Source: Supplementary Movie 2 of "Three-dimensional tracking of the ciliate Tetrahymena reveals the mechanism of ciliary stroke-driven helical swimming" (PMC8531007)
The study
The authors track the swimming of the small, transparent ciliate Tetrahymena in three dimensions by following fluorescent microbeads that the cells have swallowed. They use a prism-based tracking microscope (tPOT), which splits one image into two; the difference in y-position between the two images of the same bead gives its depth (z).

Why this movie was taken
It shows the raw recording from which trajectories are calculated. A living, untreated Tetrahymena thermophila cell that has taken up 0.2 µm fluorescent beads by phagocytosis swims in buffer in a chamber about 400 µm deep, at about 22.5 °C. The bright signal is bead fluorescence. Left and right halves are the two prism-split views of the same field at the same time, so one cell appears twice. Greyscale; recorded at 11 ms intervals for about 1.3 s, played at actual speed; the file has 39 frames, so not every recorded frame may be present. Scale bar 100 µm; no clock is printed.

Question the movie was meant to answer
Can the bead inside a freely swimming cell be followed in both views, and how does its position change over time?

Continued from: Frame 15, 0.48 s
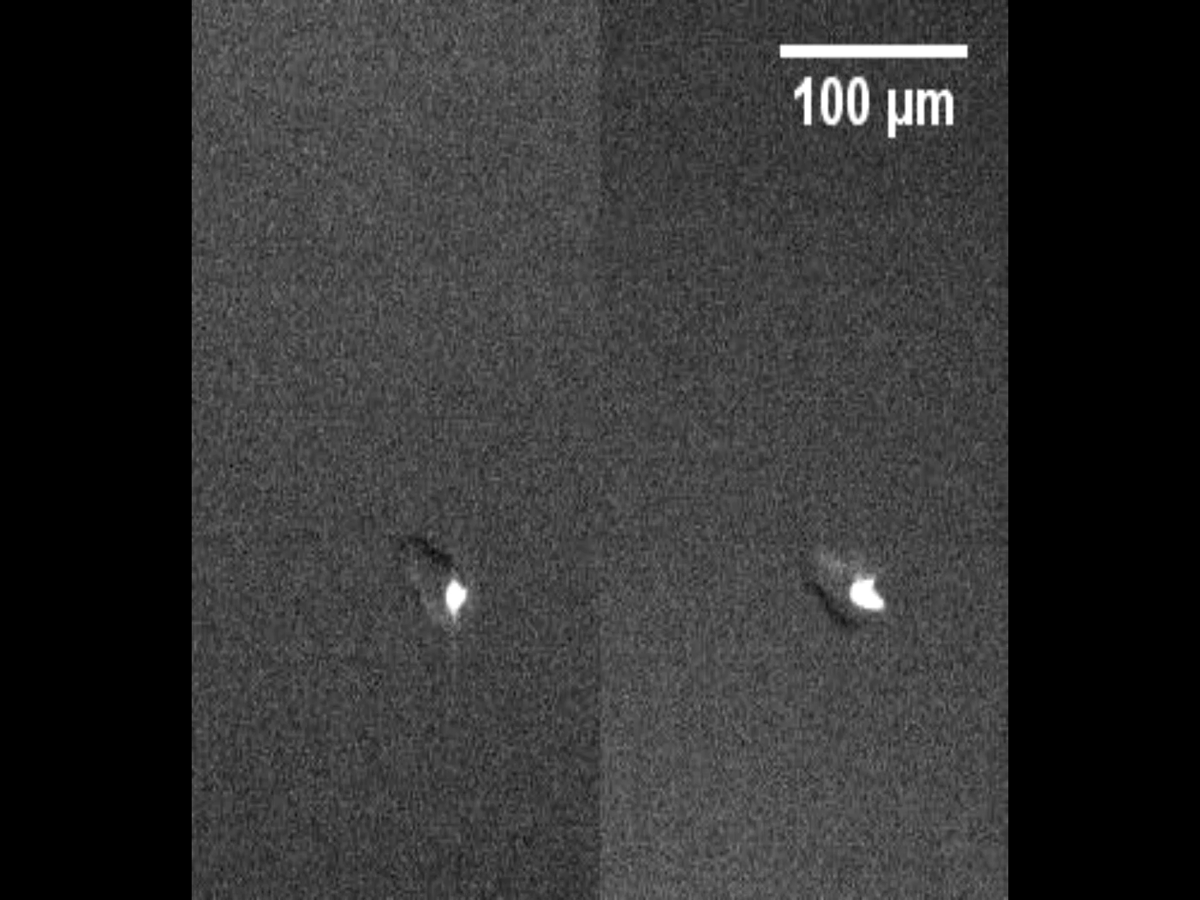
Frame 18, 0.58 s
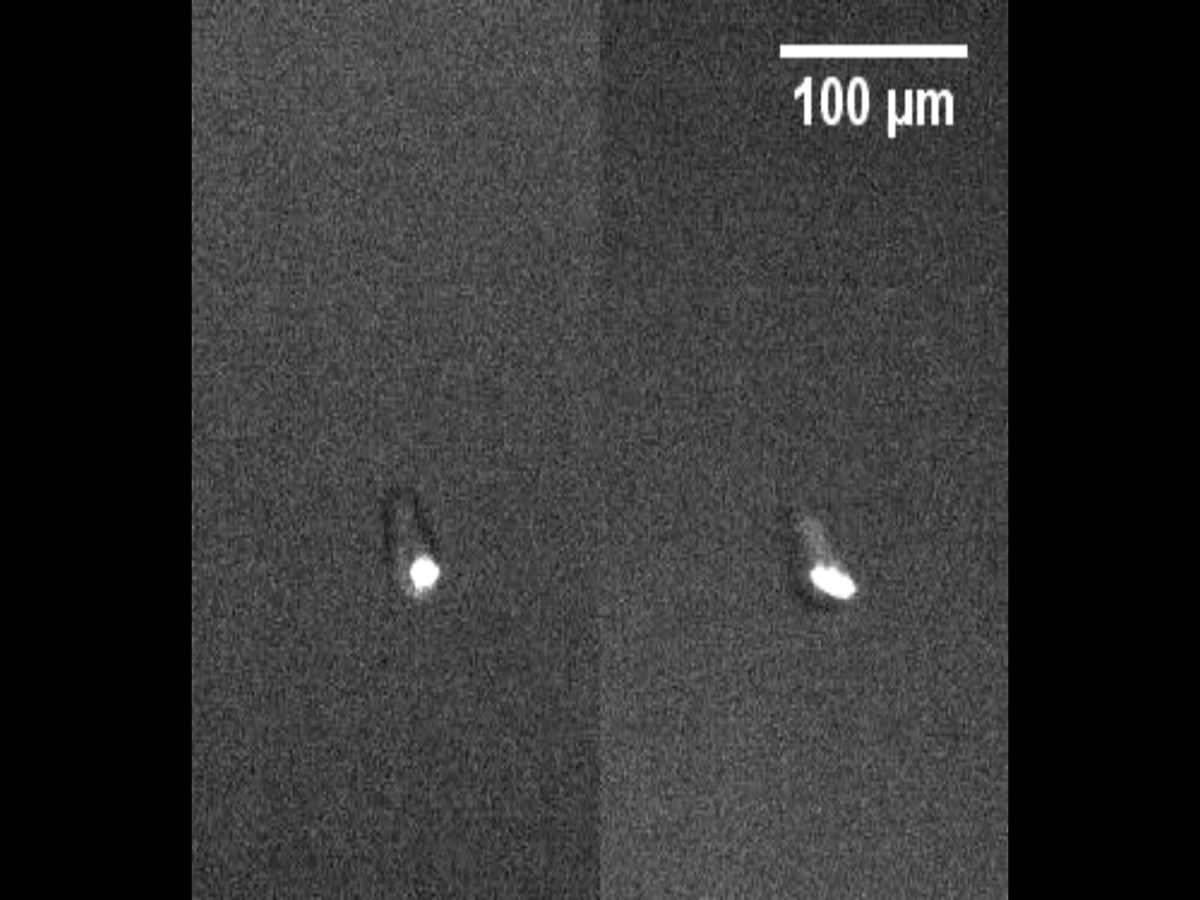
The cell's body is now clearly swinging back, confirming in both views what was only probable at 0.48 s. The anterior heads almost straight toward the cell's original course while the beads still drift sideways beneath it, so the long axis rotates back about 30–35° in 0.1 s. The beads' sideways steps also shrink, so the rear is starting to follow the front, as it did with a lag in the first swing. A reversal of ciliary torque seen in the image plane, as expected when an obliquely held cell rolls, now makes one steady steering turn unlikely; a second, opposite steering change is still possible.

The beads advance about 19 µm, and in-plane speed drops from near 220 to 160 µm/s. Their relative height changes by about 4 µm and their spots reshape differently in the two views, suggesting renewed depth change that could account for part of this slowing. The earlier depth change, at 0.24–0.38 s, slowed the cell much less, so the path may also be tilted through depth. The cargo stays a few micrometres toward the same flank, and the outline shows no clear change in breadth, so rolling is not visible directly.

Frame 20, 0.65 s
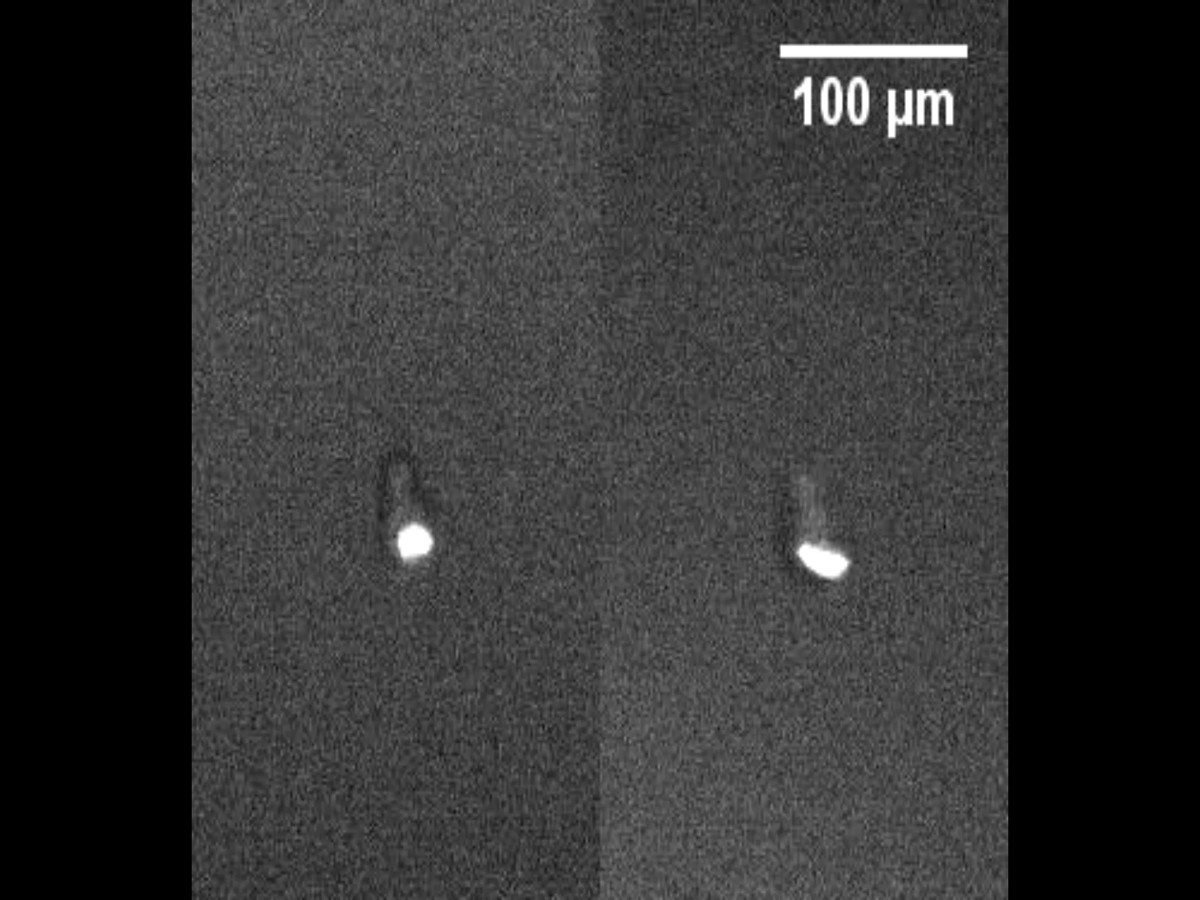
The cell's rear is now following its front through the return swing. The beads' course, nearly 80° from its start at 0.48 s, has come back to roughly 20°. The long axis rotates only about another 10–15°, more slowly than before, so body and travel now lie within about 10° of each other. The torque seen in the image plane is probably weakening again as the cell rolls, which strengthens the case for a helical cycle, although two opposite steering turns could still give this path.

The beads advance about 14 µm in one view but only 10 µm in the other, and their height mismatch more than doubles, from about 3.5 to 8 µm. With both spots enlarging, this supports real depth change, so some thrust is probably carrying the cell out of the plane; averaged in-plane speed stays low, near 175 µm/s. Glare hides the cargo's exact position in the posterior, so a complete roll remains unproven.

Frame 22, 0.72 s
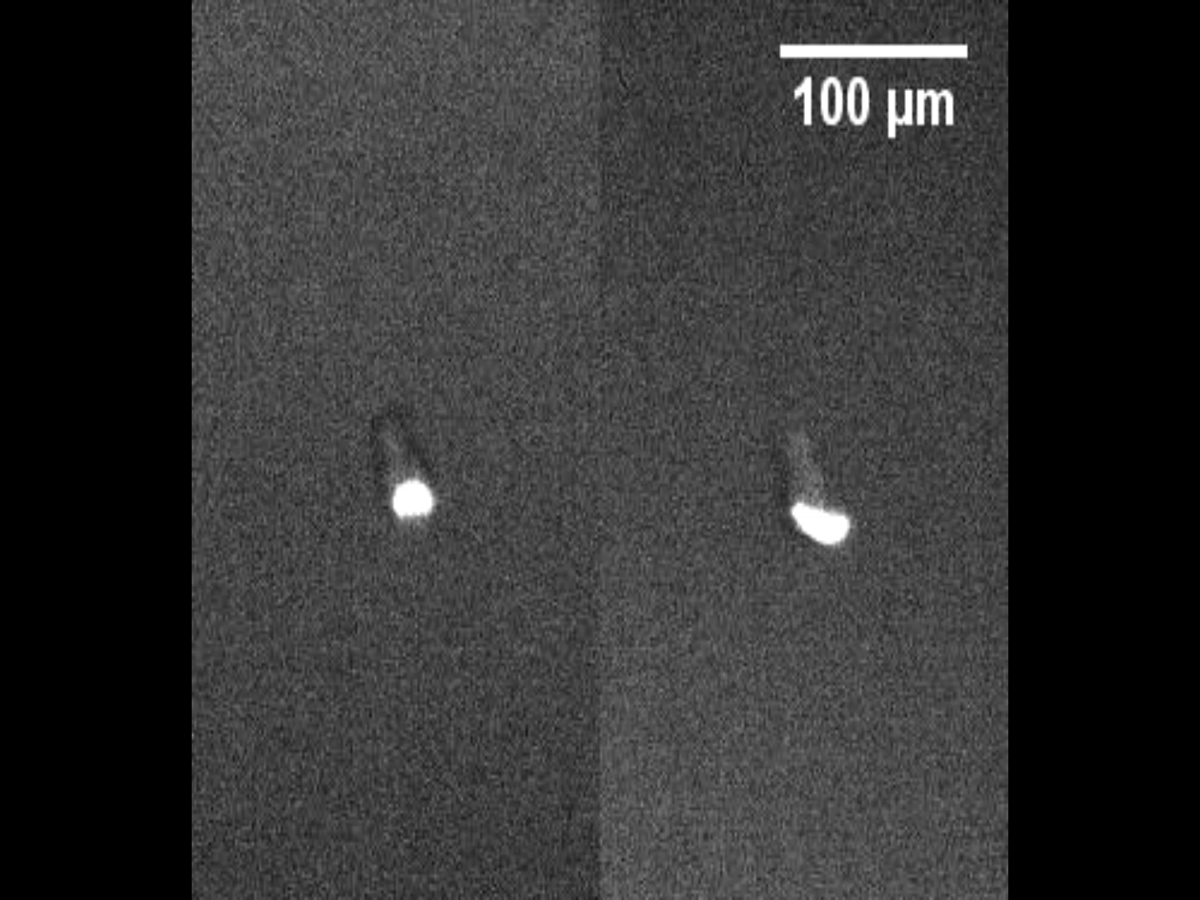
The cell has stopped its return swing and may be starting to lean again toward the side of the first swing. The anterior shifts that way while the beads barely move sideways, tilting the long axis by roughly 5–10°; this is close to what the faint front edge allows to be measured, so the renewed swing is only probable. The beads' course has straightened from roughly 20° to within about 5° of its original direction. A leaning body over a nearly straight-moving rear resembles the state at 0.17 s, as expected if ciliary torque is rolling around with the cell and a helical cycle of roughly 0.55 s is repeating. Similar steering changes remain possible.

The beads advance about 15–17 µm, so in-plane speed recovers to near 250 µm/s. Their height mismatch widens from about 8 to 10 µm and both spots enlarge, suggesting that depth change continues modestly. With the cargo's edges lost in glare, axial rotation remains unproven.

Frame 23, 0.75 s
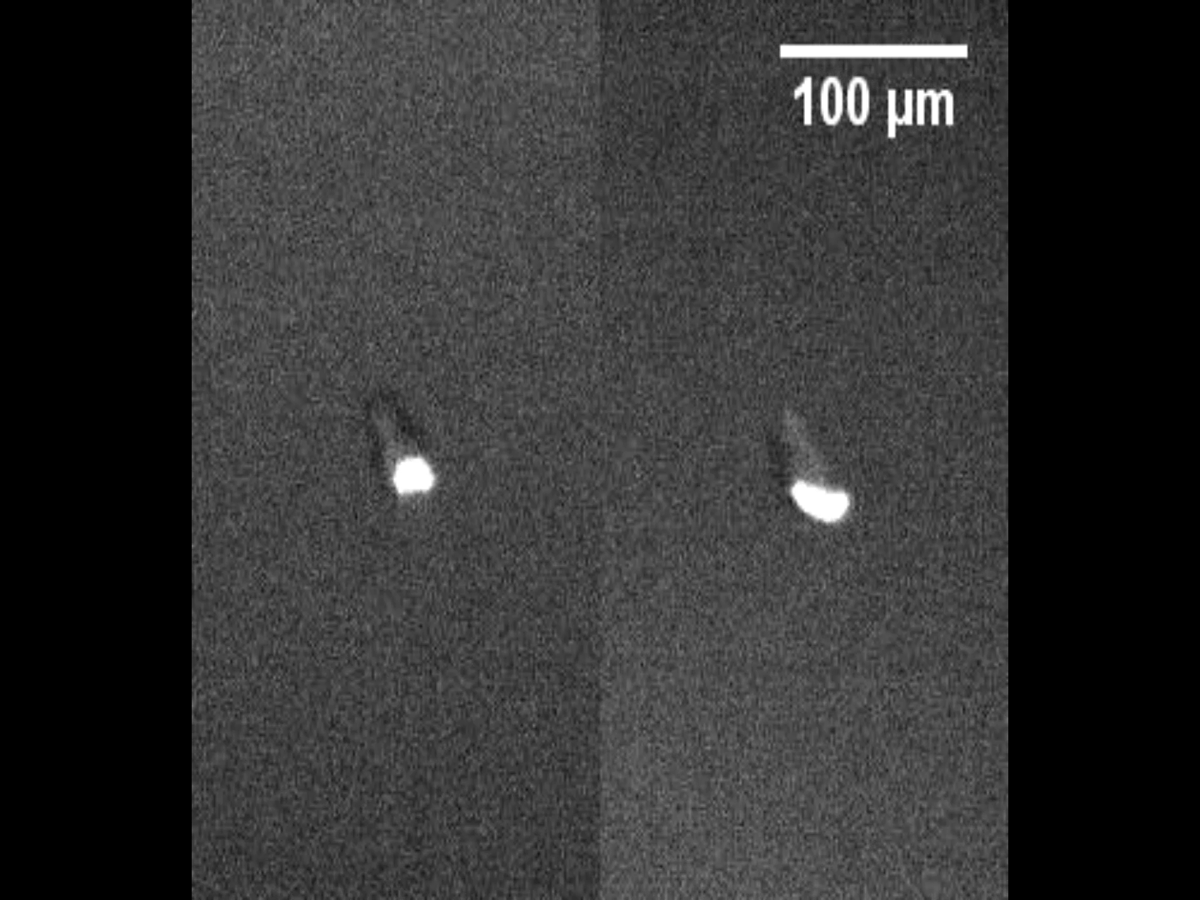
The cell is now swinging again toward the side of its first lean, and both views agree, which confirms what was only probable at 0.72 s. The anterior moves about 4–5 µm sideways while the beads go almost straight ahead, adding roughly 10° and bringing the lean to about 30–35°. Lean, straight rear path and speed (about 9 µm advanced, near 265 µm/s) all resemble 0.21 s, so the motion is repeating after roughly 0.55 s. Ciliary torque that turns with a rolling body would naturally restore the same lean once per turn; independent steering changes would have to match this timing by chance, so a helical cycle is now the better explanation, though only the start of a second cycle is visible.

The beads' height mismatch stays near 10 µm, so no new depth change is resolved. It is a little larger than the 7 µm at 0.21 s, so the helix may also be drifting in depth. The cargo's shape barely changes, and axial rotation is still inferred rather than seen.

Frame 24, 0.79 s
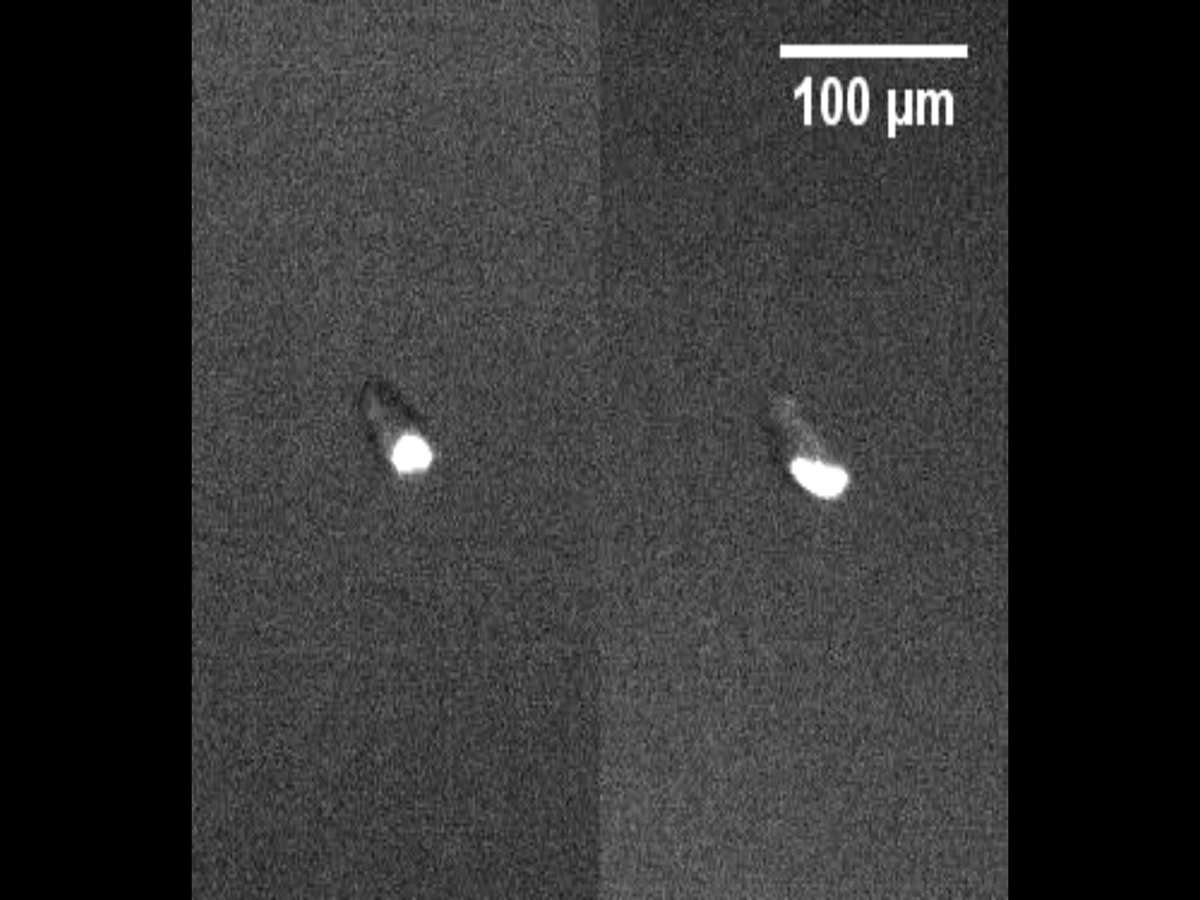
The cell keeps swinging through its second lean, and the cycle continues to match the first. The anterior moves another 4–6 µm sideways in both views while the beads go almost straight ahead, adding several degrees and bringing the lean to about 40°. That lean, the straight rear path and the in-plane speed (about 9 µm advanced, near 270 µm/s) closely match 0.24 s, so a second phase of the motion has repeated after about 0.55 s. The ciliary torque is therefore probably being carried around by a rolling body, which strengthens the helical reading. If so, the rear should soon bend toward the leaning side, as it did at 0.31 s; so far it has barely done so.

The beads' height mismatch is almost unchanged, near 9.5–10 µm, so no new depth change is resolved. The body keeps its length, so most of this swing lies in the image plane. The posterior cargo becomes slightly less concave in one view without crossing the midline, so axial rotation is still inferred.

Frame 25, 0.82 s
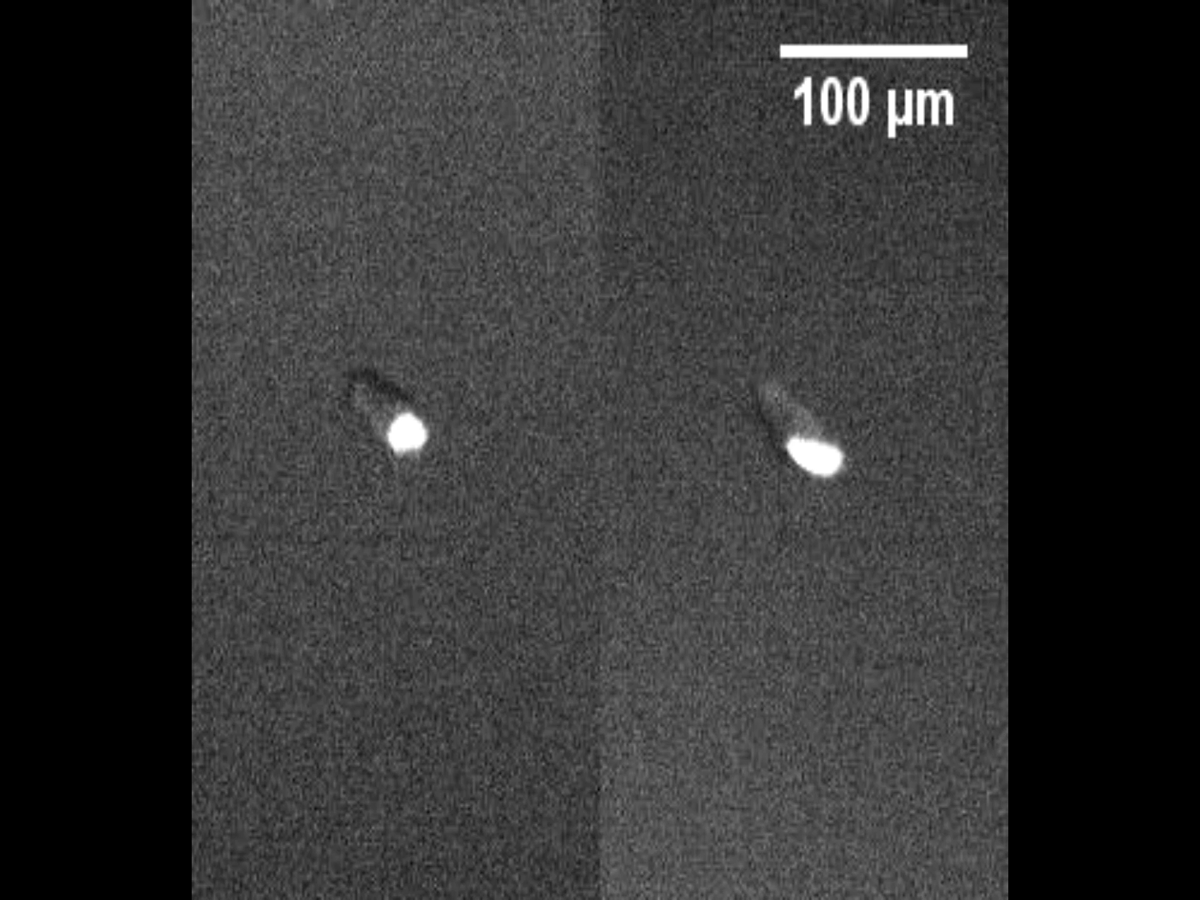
The cell's rear is now beginning to follow its front into the second bend, as the helical reading predicted at 0.79 s. The beads shift about 2–3 µm toward the leaning side while advancing, so their course turns to roughly 16° in both views. The anterior moves farther, about 8 µm sideways, adding roughly 10–15° and bringing the lean to about 50–55°. Front leading, rear lagging is the same order as in the first swing, and this state fits between those at 0.24 and 0.31 s. A third phase therefore repeats after roughly 0.55 s, which makes ciliary torque carried around by a rolling body more likely, with separate steering turns less so.

The beads advance about 9 µm, near 260 µm/s, and their height mismatch stays near 9 µm, so thrust looks steady and no depth change is resolved. The cargo loses more of its concave edge in one view, which could be slight rolling or defocus; it does not cross the midline, so axial rotation is still inferred.

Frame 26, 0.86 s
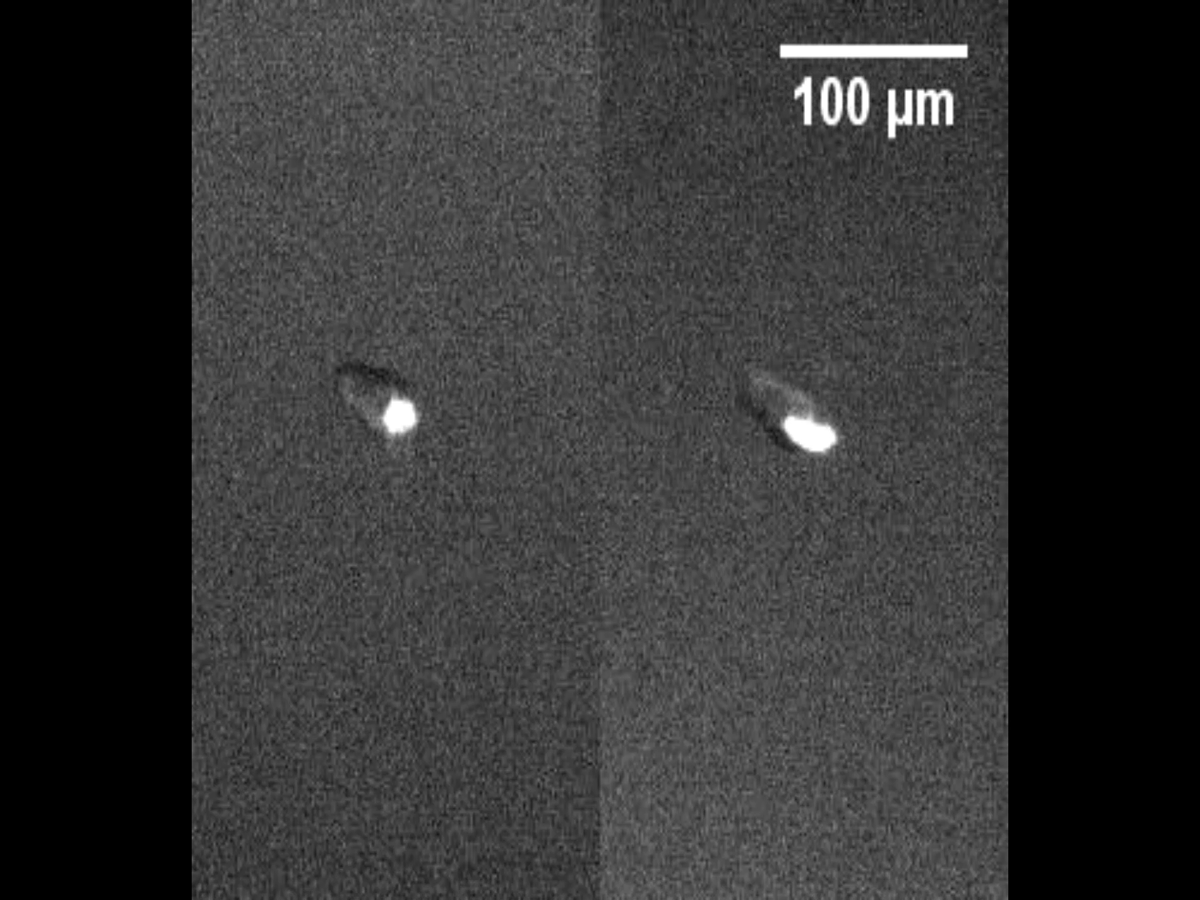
The cell is bending fully into its second turn, and the depth signal has now begun to repeat as well. The anterior moves about 8 µm sideways while the beads shift 3–4 µm the same way, so the lean grows to about 60° and the rear's course bends to about 18–29° in the two views. The beads' height mismatch, nearly steady since 0.72 s, falls from about 9 to 7 µm and both spots become more compact, so the cargo's depth is probably starting to reverse.

The lean, bent course and compacting spots together recur from 0.31 s, again after roughly 0.55 s. A roll that carries ciliary torque around the body would couple sideways swing and depth in this way, whereas separate steering turns would have to match both. In-plane speed stays near 250 µm/s, so thrust looks steady. The body outline does not change measurably in breadth, and axial rotation is still inferred.

